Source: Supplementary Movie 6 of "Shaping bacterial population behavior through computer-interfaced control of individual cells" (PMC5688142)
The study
The authors grow single Escherichia coli cells in narrow microfluidic channels ("mother machine"), measure each cell's fluorescence every 6 min, and let a computer send each one its own light. Green light activates and red light deactivates a promoter (CcaSR system) driving the cyan fluorescent protein Cerulean (CFP).

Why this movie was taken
It tests a part-living, part-digital negative feedback circuit with communication between cells. Each cell's measured CFP adds to a virtual inhibitory signal, which also decays; above a threshold the cell gets red light, otherwise green. Here four cells are positively coupled in a ring: at each step 10% of a cell's signal passes to each of its two nearest neighbours. Upper panels (cells 1 to 4): CFP images (grey) of each mother cell's measurement region, about 2.6 × 5.2 µm; other cells may enter the region. Lower plot: CFP (a.u.) against time, line colours matching the cell labels. Printed clock 0 to 1200 min; no scale bar.

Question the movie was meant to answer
How does CFP change over time in each of the four coupled cells, and how do their time courses compare?

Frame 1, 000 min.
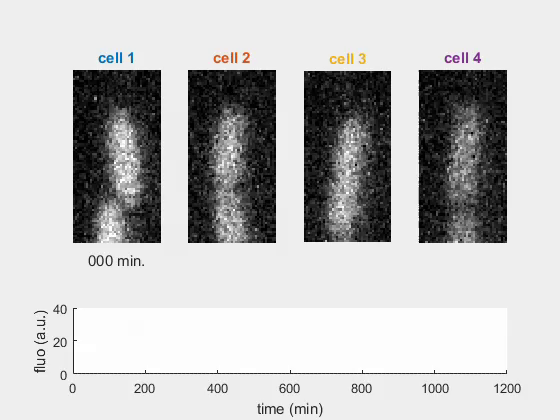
Each mother cell here is half of a feedback loop, with a computer closing the other half. In the CcaSR system, known from other work, green light makes the sensor kinase CcaS phosphorylate CcaR, which turns on the promoter, here driving Cerulean; red light reverses this. Existing Cerulean is probably stable, so after shut-off a cell would lose it mainly by growth and division, diluting it over generations. Transcription, translation and fluorophore maturation add delay, as does the virtual inhibitor, which must build up above threshold before red light is given and decay before green returns. Delayed negative feedback of this kind tends to oscillate, while noisy expression and growth should make separate cells drift out of step. The experiment asks whether sharing inhibitor around the ring, which no molecule carries between these channels, pulls their rhythms together.

At the start, all four rod-shaped mothers already contain Cerulean spread through the cytoplasm, so the promoter has been at least partly active beforehand. Cell 1 looks brightest and cell 4 dimmest, suggesting unequal starting levels. Neighbouring cells, probably progeny, lie next to mothers 1, 2 and 4 at similar brightness, as expected if division shares out the protein. The plot is still empty, so no rhythm or phase can be judged yet.

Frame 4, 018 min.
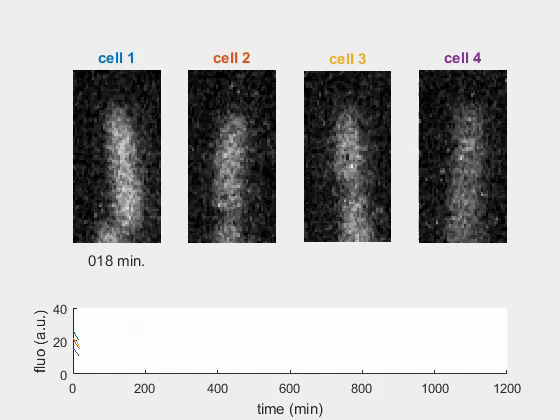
All four cells are losing Cerulean faster than they replace it. Their traces fall together, from roughly 25 to 21 in cell 1, about 20 to 16 in cells 2 and 3, and 15 to 11 in cell 4. Growth probably explains much of this: mothers 1, 2 and 4 lengthen and push their neighbours toward the edge of the measurement region, spreading existing protein through more cytoplasm. Cell 3 also extends, then shows a dimmer, narrower zone along its length, perhaps a forming septum; division itself would split the protein without lowering its concentration.

A drop of about a fifth to a quarter in 18 min fits dilution over a doubling time near an hour or less, with little new synthesis, though bleaching could add to it. The light given is not shown, and because expression lags, this fall may reflect earlier promoter activity. The shared decline could come from shared starting conditions, so it is not yet evidence of coupling.

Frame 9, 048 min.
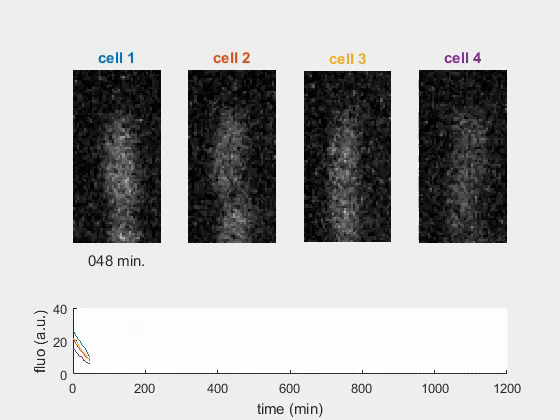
All four promoters now appear to be nearly silent, and growth is probably clearing the Cerulean that remains. The traces have roughly halved in 30 min, to about 9 in cell 1, 8 in cells 2 and 3, and 6 in cell 4, and the cytoplasm has dimmed along the whole length of each mother. Cell 1 falls proportionally faster than in the first 18 min, as if late synthesis or maturation of earlier protein had been slowing its loss. The cells are dividing: the narrowed zone in mother 3 opens into a dark gap by about 24 to 30 min, so it was a septum, and mother 2 now lies above a separate, offset body. Dilution alone would need a doubling time near 30 min, so bleaching may contribute.

The absolute gap between cells has shrunk from about 10 to about 3 units, but shared proportional decay would do this without coupling. Accumulated virtual inhibitor probably keeps the cells under red light, though neither is shown, and no trace has yet turned upward.

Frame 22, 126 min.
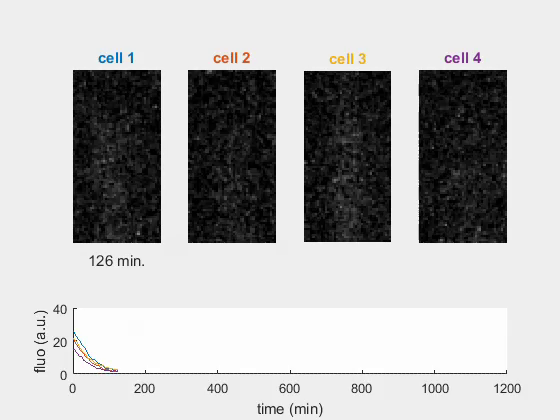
All four mothers have now grown their Cerulean almost away, and none yet shows renewed expression. The traces fell from 6 to 9 units to about 2, and mothers 2 and 4 have nearly sunk into the camera noise while 1 and 3 remain faintly visible. That is roughly two halvings in 78 min, with the steepest absolute loss early and a flattening tail, as expected when a stable protein is diluted by growth with little replacement. The cells are clearly still dividing: around 60 min a dark gap again separates mother 3 from the cell below it, about 36 min after its previous separation. One generation in about 36 min is close to the halving time, so growth alone can account for most of the loss.

With so little Cerulean, each cell now adds almost nothing to its virtual inhibitor, so that signal should be decaying toward the threshold for green light. Green may even have returned already, its effect hidden by expression lag. The cells therefore share a common trough, but a shared floor would align them without coupling; the timing of their recovery will be more informative.

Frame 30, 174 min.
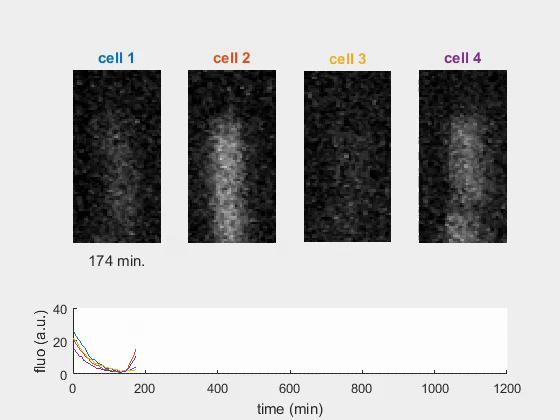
The promoter has switched back on, first and most strongly in cells 2 and 4, so new Cerulean now outpaces dilution. After bottoming near 1 to 2 at about 140 min, cell 2 turns up by about 150 min and reaches roughly 15; cell 4 follows closely to about 11, while cell 1 has climbed only to about 4 and cell 3 stays near 2. The new protein fills the cytoplasm of mother 2, and in mother 4 it also fills an offset body beyond a dark gap, probably a recent daughter.

Given the expression lag, green light probably returned while the cells still looked dark. Cells 2 and 4, the dimmest at 126 min, may have fallen below the inhibitor threshold first, though noisy promoter reactivation or a slower response could also delay 1 and 3. The leaders sit opposite each other in the ring, so they share inhibitor only through the laggards. At this first recovery, then, coupling has not aligned all four cells.

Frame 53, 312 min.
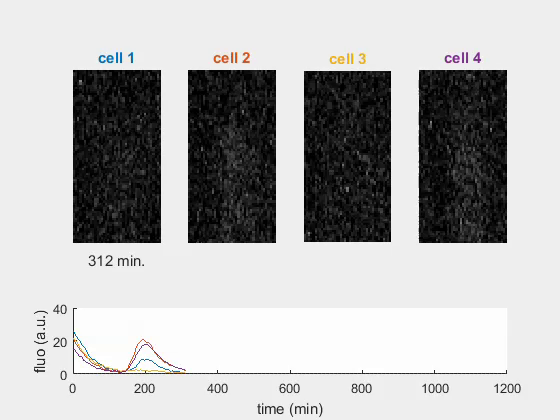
Negative feedback has now ended the first pulse: cells 1, 2 and 4 stop making Cerulean at nearly the same time and then grow it away. Their traces peak between about 190 and 205 min, near 21 in cell 2, 18 in cell 4 and only 9 in cell 1, then fall to about 1 to 3. From 240 to 312 min, cells 2 and 4 lose roughly two halvings, much as in the first decay, which again fits dilution with little synthesis. Mothers 2 and 4 keep dividing, each parting from a body beyond it between about 198 and 210 min.

Cell 3 misses the pulse, staying near 2 and then fading into the noise. Cells 1 and 3 each neighbour both strong cells, so imported inhibitor may have cut cell 1 short and held cell 3 under red light; weak promoter response is the alternative. The shared shut-off is not yet evidence of coupling. In the paper's movie of four uncoupled cells with this kind of circuit, three also peak at about 185 to 205 min and one follows at about 245, so a common start can align the first pulse, and weak pulses there also end without imported inhibitor.

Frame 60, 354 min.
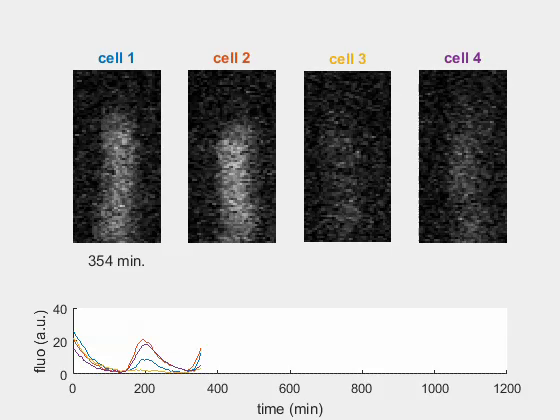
The loop has released all four promoters for a second pulse, and this time even cell 3 responds. Cell 2 turns up first, by about 330 min, and reaches roughly 16; cell 1 follows within about 10 min to around 13, filling its cytoplasm with new Cerulean. Cells 4 and 3 start later and more weakly, at about 5 and 3. This recovery comes about 180 min after the first, the first sign of a repeating rhythm.

Virtual inhibitor has probably decayed below threshold in every cell, with green light returning some time before Cerulean became visible. The near-common start is what shared inhibitor should produce, and cell 3's faint rise fits its having been held under red light earlier, though a sluggish promoter is not excluded. Cell 2 made the most Cerulean last time yet leads again, while cell 4 now lags, so inhibitor made by each cell alone does not explain the order; promoter noise or growth differences probably contribute.

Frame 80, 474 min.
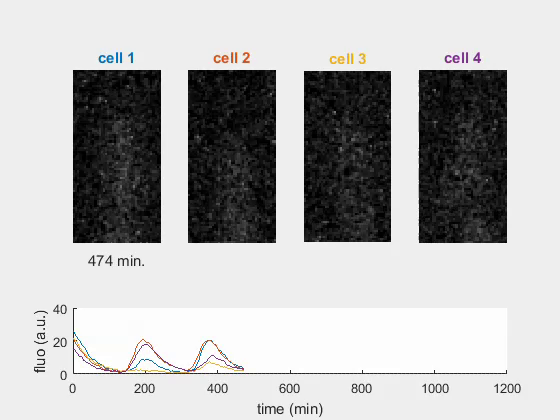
All four cells now complete a pulse together: negative feedback shuts their promoters off almost in unison, and growth clears the Cerulean. Cells 1 and 2 peak near 20 at about 375 to 380 min, cell 3 near 7 at about the same time, and cell 4 near 11 perhaps 10 min later. By 474 min all have converged at roughly 2 to 4. The strong cells lose a little over two halvings in 90 min, again consistent with dilution; mother 1 is separated from an offset body by a dark gap at 372 min, so division continues. Mother 4 divides by 384 to 390 min, then shifts abruptly toward the open end of its channel at 396 min while its cytoplasm stays equally bright, so the shift does not cause its later decline.

Cells 3 and 4 stop at a third to half of the strong cells' Cerulean, yet on nearly the same schedule. Each borders one strong cell, so imported inhibitor may have helped push them over threshold, although weak pulses also end by themselves in uncoupled cells. The timing is more telling: these four peaks fall within about 12 min, whereas second peaks in the paper's uncoupled movie are already spread over more than 60 min. Amplitude is not fixed: cell 1 doubled its peak while cell 4 weakened, arguing against a permanently sluggish promoter in cell 1. Cell 3 clearly can respond, but remains weakest.

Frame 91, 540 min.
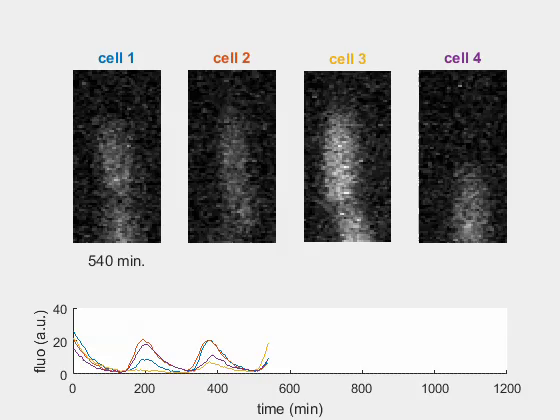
The loop releases all four promoters for a third pulse, and cell 3, the weakest responder until now, leads it. Cerulean bottoms out near 2 in every cell around 500 min, then cell 3 turns up by about 510 to 516 min and climbs to nearly 20 by 540 min, already well past its previous peak of 7. Cells 1 and 4 reach only about 8 to 10, and cell 2, formerly the leader, looks similar or dimmer. Growth continues: mother 3 goes from one long, kinked body to a bright rod with a narrowed junction to an offset one, probably dividing.

This recovery again comes about 180 to 185 min after the last, supporting a shared period. Cell 3's fast rise rules out a permanently weak promoter. It added least inhibitor in the last pulse, so its virtual level probably crossed threshold first, though the same low output did not let it lead the second pulse. Sharing therefore seems to set when cells restart more than how strongly. Similar intrinsic periods alone are a weaker explanation, because the paper's uncoupled cells, released from the same kind of shared decline, had already drifted apart by their second pulse.

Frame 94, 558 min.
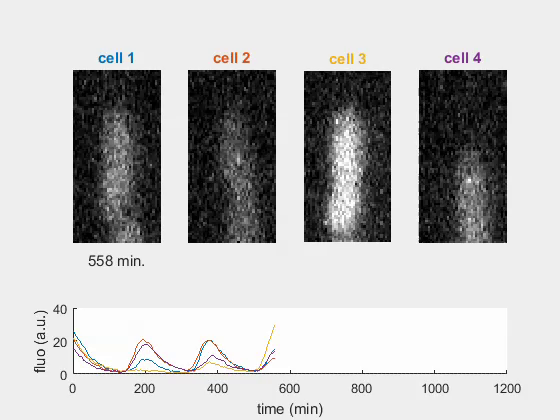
All four promoters are still driving net Cerulean accumulation, and cell 3 is making far more than any cell in the earlier pulses. Its trace climbs almost steadily from about 19 to 30 in 18 min, above even the starting levels, while mother 3 lengthens and parts from the body beyond it. Because growth keeps diluting the protein, synthesis must be faster than the net slope shows. Cells 1 and 4 rise to about 14 to 15, but cell 2 reaches only about 9 to 10 and seems to level off in the last step.

Cell 3 is now probably the ring's largest source of virtual inhibitor, feeding cells 2 and 4. Import could explain cell 2 stalling early, yet cell 4 borders cell 3 too and keeps rising, so weaker expression in cell 2 is also likely. Continued accumulation does not mean the light is still green: after a switch to red, existing transcripts and maturing Cerulean would keep the signal rising for a while.

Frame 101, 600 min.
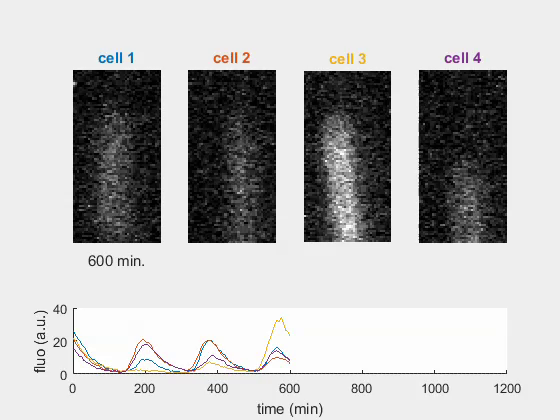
Negative feedback has now ended the third pulse in all four cells, and dilution again exceeds Cerulean synthesis. Cells 1, 2 and 4 peak near 16, 10 and 14 at about 565 min; cell 3 slows sharply at the same time, then peaks near 34 about 10 min later. Mother 3 pinches and separates from an offset daughter by 576 min, both equally bright, then lengthens and dims to about 23. The other three fall to roughly 6 to 9, and halving times near 40 min in cells 1, 3 and 4 fit growth with little synthesis.

Cell 2 turns over with cells 1 and 4, so its earlier levelling was a low amplitude rather than a distinctly early stop. Cell 1 does not border cell 3 yet stops on time, consistent with inhibitor passing around the ring step by step, though its own output contributes. Peaks remain about 185 min apart despite a more than threefold amplitude spread. Cell 3's lingering Cerulean should keep feeding inhibitor into the ring, possibly delaying the next restart.

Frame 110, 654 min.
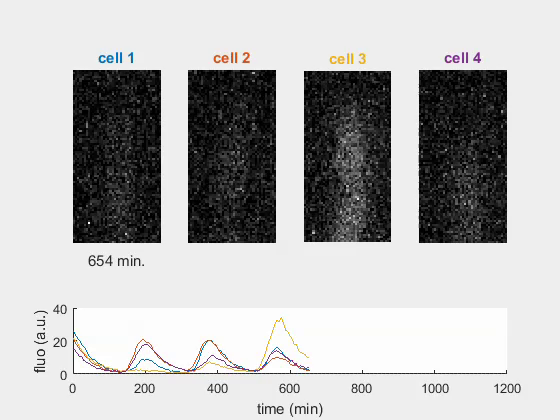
All four promoters remain effectively off, and growth is clearing the third pulse's Cerulean with no sign of restart. Cell 3 falls from about 23 to 10 in 54 min, while cells 1 and 4 drop from about 8 to roughly 3 and cell 2 from about 6 to 2, nearly into camera noise. Mother 3 shows a dark gap from an offset body again at 612 min, 36 min after the separation seen at 576, then lengthens and dims. That interval is close to the roughly 40 to 45 min halving in cell 3, direct support for dilution by growth rather than degradation.

Because all cells lose protein at similar fractional rates, cell 3's larger pulse simply takes longer to clear. At the same phase of the previous cycle all four had converged at 2 to 4, but cell 3 is still at least threefold above the rest. It is probably still adding inhibitor to itself and, by sharing, to cells 2 and 4. If earlier timing held, restart would come near 690 min, so any delay there would test this.

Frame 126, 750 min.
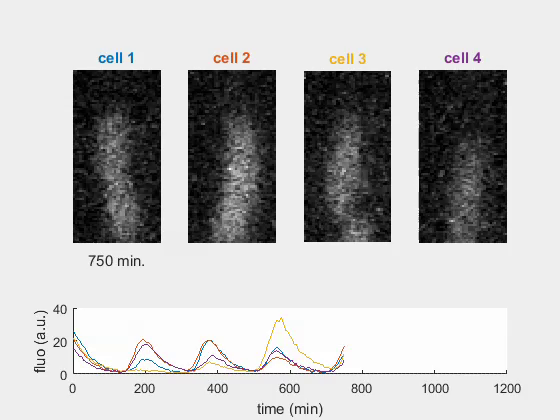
The ring restarts all four promoters for a fourth pulse, but later than before, as expected if cell 3's large pulse loaded it with extra inhibitor. Cells 1, 2 and 4 sink to about 1 to 2 and are nearly lost in noise from about 672 to 702 min, while cell 3 is still diluting from about 7 to 4. New Cerulean is visible in mothers 1 and 2 by 720 min, and in 3 and 4 by about 732 to 750. Cell 2 reaches about 17, cells 1 and 3 roughly 10 to 12, and cell 4 about 8.

The upturn comes about 200 min after the last, against about 180 to 185 earlier. The dim cells made little inhibitor of their own while they waited, so import from cell 3, relayed to cell 1 through 2 and 4, probably held them under red light. Cycle-to-cycle variability could also explain a 15 to 20 min delay. Cell 2, which borders cell 3, leads, whereas cell 4, also its neighbour, lags, so promoter noise still shapes individual strength.

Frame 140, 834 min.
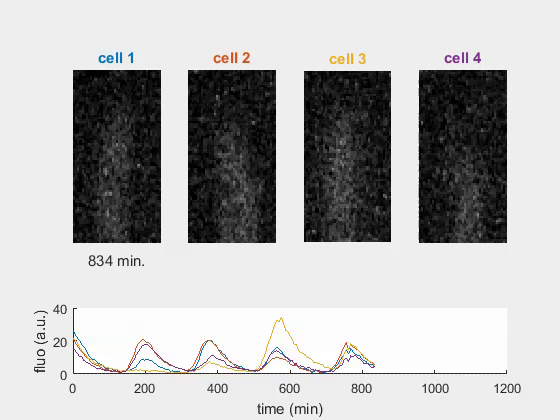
Negative feedback now ends the fourth pulse in all four cells, and this is their most evenly matched pulse so far. Cell 2, which restarted most strongly, peaks first near 19 at about 757 min; cells 3 and 1 reach about 18 and 15 roughly 10 min later, and cell 4 levels near 11 to 12 until about 785. A brief dip near 762 min in several traces blurs these peak times and is probably a focus or illumination artefact, since stable Cerulean could not vanish and return so fast.

By 834 min all have fallen to about 4 to 6, with halvings near 40 min, again matching dilution by growth; mother 1 is parted from an offset body at 762 min, so division continues. Peaks came about 195 min after the third, carrying the late restart forward. Their spread is now under twofold. Cell 3's return to an ordinary amplitude shows its earlier burst was transient, probably expression noise. Because shared inhibitor does not equalize expression strength directly, this similarity may be partly chance.

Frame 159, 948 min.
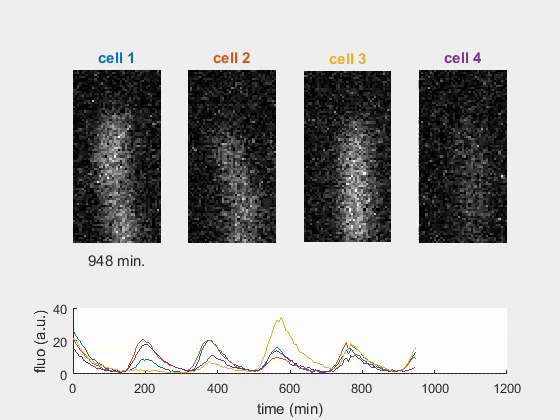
The loop clears the fourth pulse, holds all four promoters silent through a common trough, then releases them for a fifth. Cerulean falls to about 1 to 2 and nearly disappears into camera noise by 888 min. Cells 1, 2 and 3 turn up together around 910 to 920 min and reach about 7 by 930. By 948 min cell 3 is near 16, cell 1 near 13 and cell 2 near 10, their cytoplasm filled with new protein, while cell 4 has only about 4.

Cell 4 borders cells 1 and 3, so import from these strong producers could cut its pulse short, though its weak start probably reflects late or noisy promoter reactivation.

The restart comes about 190 to 195 min after the last: sooner than the roughly 205 min that followed cell 3's burst, but later than the 180 to 185 min of the first cycles. No cell made an outsized fourth pulse, yet the four together made more Cerulean than in the first two pulses and less than in the third. A graded delay set by the whole ring's output would fit this, while slower growth or ordinary variability could also lengthen the cycle. Shared timing nonetheless persists despite unequal expression.

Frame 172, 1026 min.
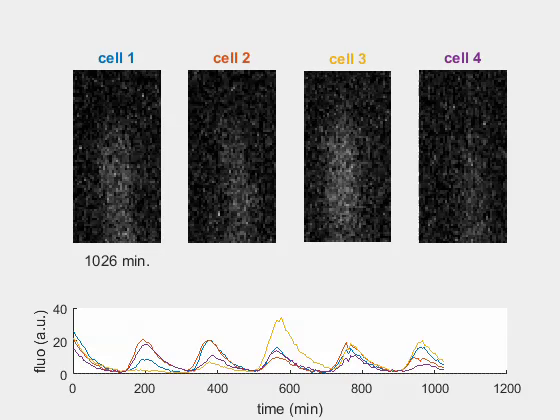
Negative feedback ends the fifth pulse in all four cells, and growth is again removing Cerulean faster than it is made. Cells 3 and 1 peak near 20 and 16 at about 960 to 970 min, and cell 4 near only 6 perhaps 10 min later. Cell 2 has already levelled near 10 by about 945 min; its dip near 960 reflects a brief slip along its channel. By 1026 min cells 3, 1, 2 and 4 hold roughly 8, 6, 4 and 2 to 3. Halvings near 35 to 40 min in the strong cells again fit dilution, and gaps separate mothers 1 and 3 from offset bodies at 960 and 984 min, so both are still dividing.

The pattern mirrors the first pulse: now cells 1 and 3 are strong, and 2 and 4, each bordering both, are weak. Imported inhibitor may help stop cell 4 on schedule at such low Cerulean, but weak expression is enough to make a small pulse, since uncoupled cells in the paper's companion movie also make them. Peaks come about 190 to 200 min after the last, so shared timing again outlasts shifting amplitudes.

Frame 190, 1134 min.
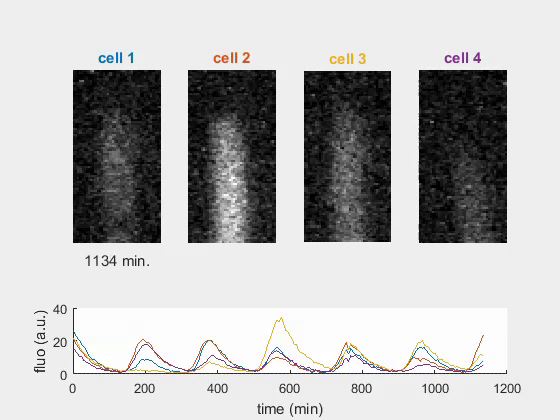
The loop clears the fifth pulse, holds all four promoters quiet through another shared trough, then releases them for a sixth. Cerulean dilutes to about 1 to 3 by 1080 min, when mothers 2 and 4 are nearly lost in camera noise. Mother 2 brightens by 1098 min and climbs to about 14 at 1116 and 23 at 1134, its cytoplasm filled with new protein. Cell 3 follows to about 11, perhaps starting to level, cell 1 to 8 and cell 4 to 5 or 6.

Restart comes only about 180 to 185 min after the last, back to the early rhythm. Restarts took about that long after pulses whose peaks summed to roughly 50 to 58, but about 193 and 204 min after sums near 64 and 74, so the delay grows with output. This supports total ring output, rather than one cell's burst, setting the inhibitor's decay time, though five intervals are few. A cell's own pulse size does not predict its own next interval in this ring, as expected if inhibitor is pooled. Cells 2 and 4 share the same neighbours yet now differ fourfold, so imported inhibitor alone cannot set amplitude; promoter strength must also vary.

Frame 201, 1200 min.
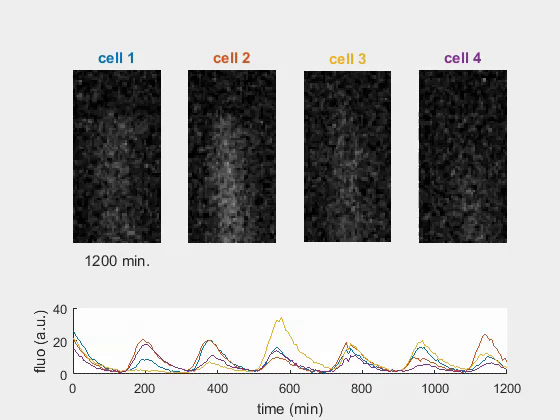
Negative feedback ends the sixth pulse in all four cells, and growth again dilutes their Cerulean. Cell 2 peaks first, near 24 at about 1140 min, then cell 3 near 12 to 13, with cells 1 and 4 near 10 and 6 to 7 by about 1155. By 1200 min cell 2 holds roughly 7 to 8 and the other three about 3 to 4. Cell 2's halving time near 35 to 40 min matches earlier decays, and dark gaps part mothers 3 and 1 from adjoining bodies at 1146 and 1158 min, so growth continues. Cell 4 again stops on schedule at low Cerulean, consistent with a shared rhythm but not by itself proof of imported inhibitor.

Over 20 h the ring produced six pulses about 175 to 210 min apart, with cell 3 skipping only the first. Peaks within a pulse mostly fell within about 20 min, while the strongest cell kept changing. This movie alone has no uncoupled cells, but the paper's companion movie does: those four start with a similar shared decline and a roughly aligned first pulse, then drift until their peaks fall anywhere in the cycle, with intervals from about 130 to 280 min. Similar periods after a common start therefore do not keep such cells together, and shared inhibitor is the likely cause of the alignment here, while noisy expression probably sets amplitude.

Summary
Each E. coli mother makes Cerulean from a promoter that is active in green light and inactive in red. A computer turns that Cerulean into a decaying virtual inhibitor, shares it around the ring and gives red light above threshold. Delay in expression, dilution and inhibitor decay turns this feedback into pulses.

All four cells began with Cerulean and diluted it to about 1 to 2 by 140 min. Cells 1, 2 and 4 then pulsed, peaking at about 190 to 205 min, while cell 3 stayed dark. All four joined five later pulses, peaking near 380, 565 to 575, 757 to 785, 945 to 985 and 1140 to 1155 min. Between pulses, Cerulean mostly halved in about 35 to 40 min while mothers divided about every 30 to 36 min, consistent with dilution of a stable protein. The lights and inhibitor levels were not shown, so their switching is inferred.

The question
The movie clearly answers the descriptive question. Cerulean oscillates in every cell with a shared period of about 175 to 210 min, with peaks usually within 20 min of each other and common troughs. Amplitudes differ: cell 3 goes from no pulse at about 200 min to 34 near 575 min, and the strongest cell keeps changing. The 174 min frame shows the uneven first restart, 558 min the shared third rise led by cell 3, 834 min the matched fourth decline, and the 1200 min plot the whole comparison.

Whether coupling causes the alignment needs the paper's other movies. Four uncoupled cells (Supplementary Movie 5) also start in a shared decline and roughly share the first pulse, but their second peaks already spread over more than 60 min and later ones scatter through the cycle, with intervals of about 130 to 280 min. With negative coupling (Movie 7), cells 1 and 3 come to peak together near 800 min and cells 2 and 4 near 900, so neighbours alternate. The sign of the coupling thus changes the phase relation, which makes shared inhibitor the likely cause here. Each condition is one set of four cells.

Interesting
First, sharing seems to pool the inhibitor. In the uncoupled cells a bigger pulse is followed by a longer wait (rank correlation about 0.6 over 42 intervals). In this ring a cell's own pulse size predicts nothing (about 0 over 19 intervals), but the summed output does: restarts came about 180 to 185 min after peaks summing to 50 to 58, and about 193 and 204 min after 64 and 74. Confidence is moderate for the contrast and low for the five-cycle trend; logged inhibitor values, or artificially added inhibitor, would test it.

Second, pulse strength varies within a cell: cell 2 peaks near 21, 20, 10, 19, 10 and 24. Uncoupled cells vary similarly, so coupling is not needed for it. CcaS/CcaR levels, plasmid copy number or cell-cycle stage could be the cause. A constitutive second reporter and identical light pulses would test this.

Third, cell 4 weakens unevenly, peaking near 18, 11, 14, 11 to 12, 6 and 7. Its channel position is not the explanation: mother 4 shifted toward the open end at 396 min, but the brightness of its cytoplasm shows the same weakening, and its trace keeps the same ratio to that brightness immediately after the shift. Lower expression, perhaps with aging or loss of sensor components, or earlier red light because of inhibitor from its neighbours could explain it. Confidence is low; a constitutive marker and the light record would separate these.

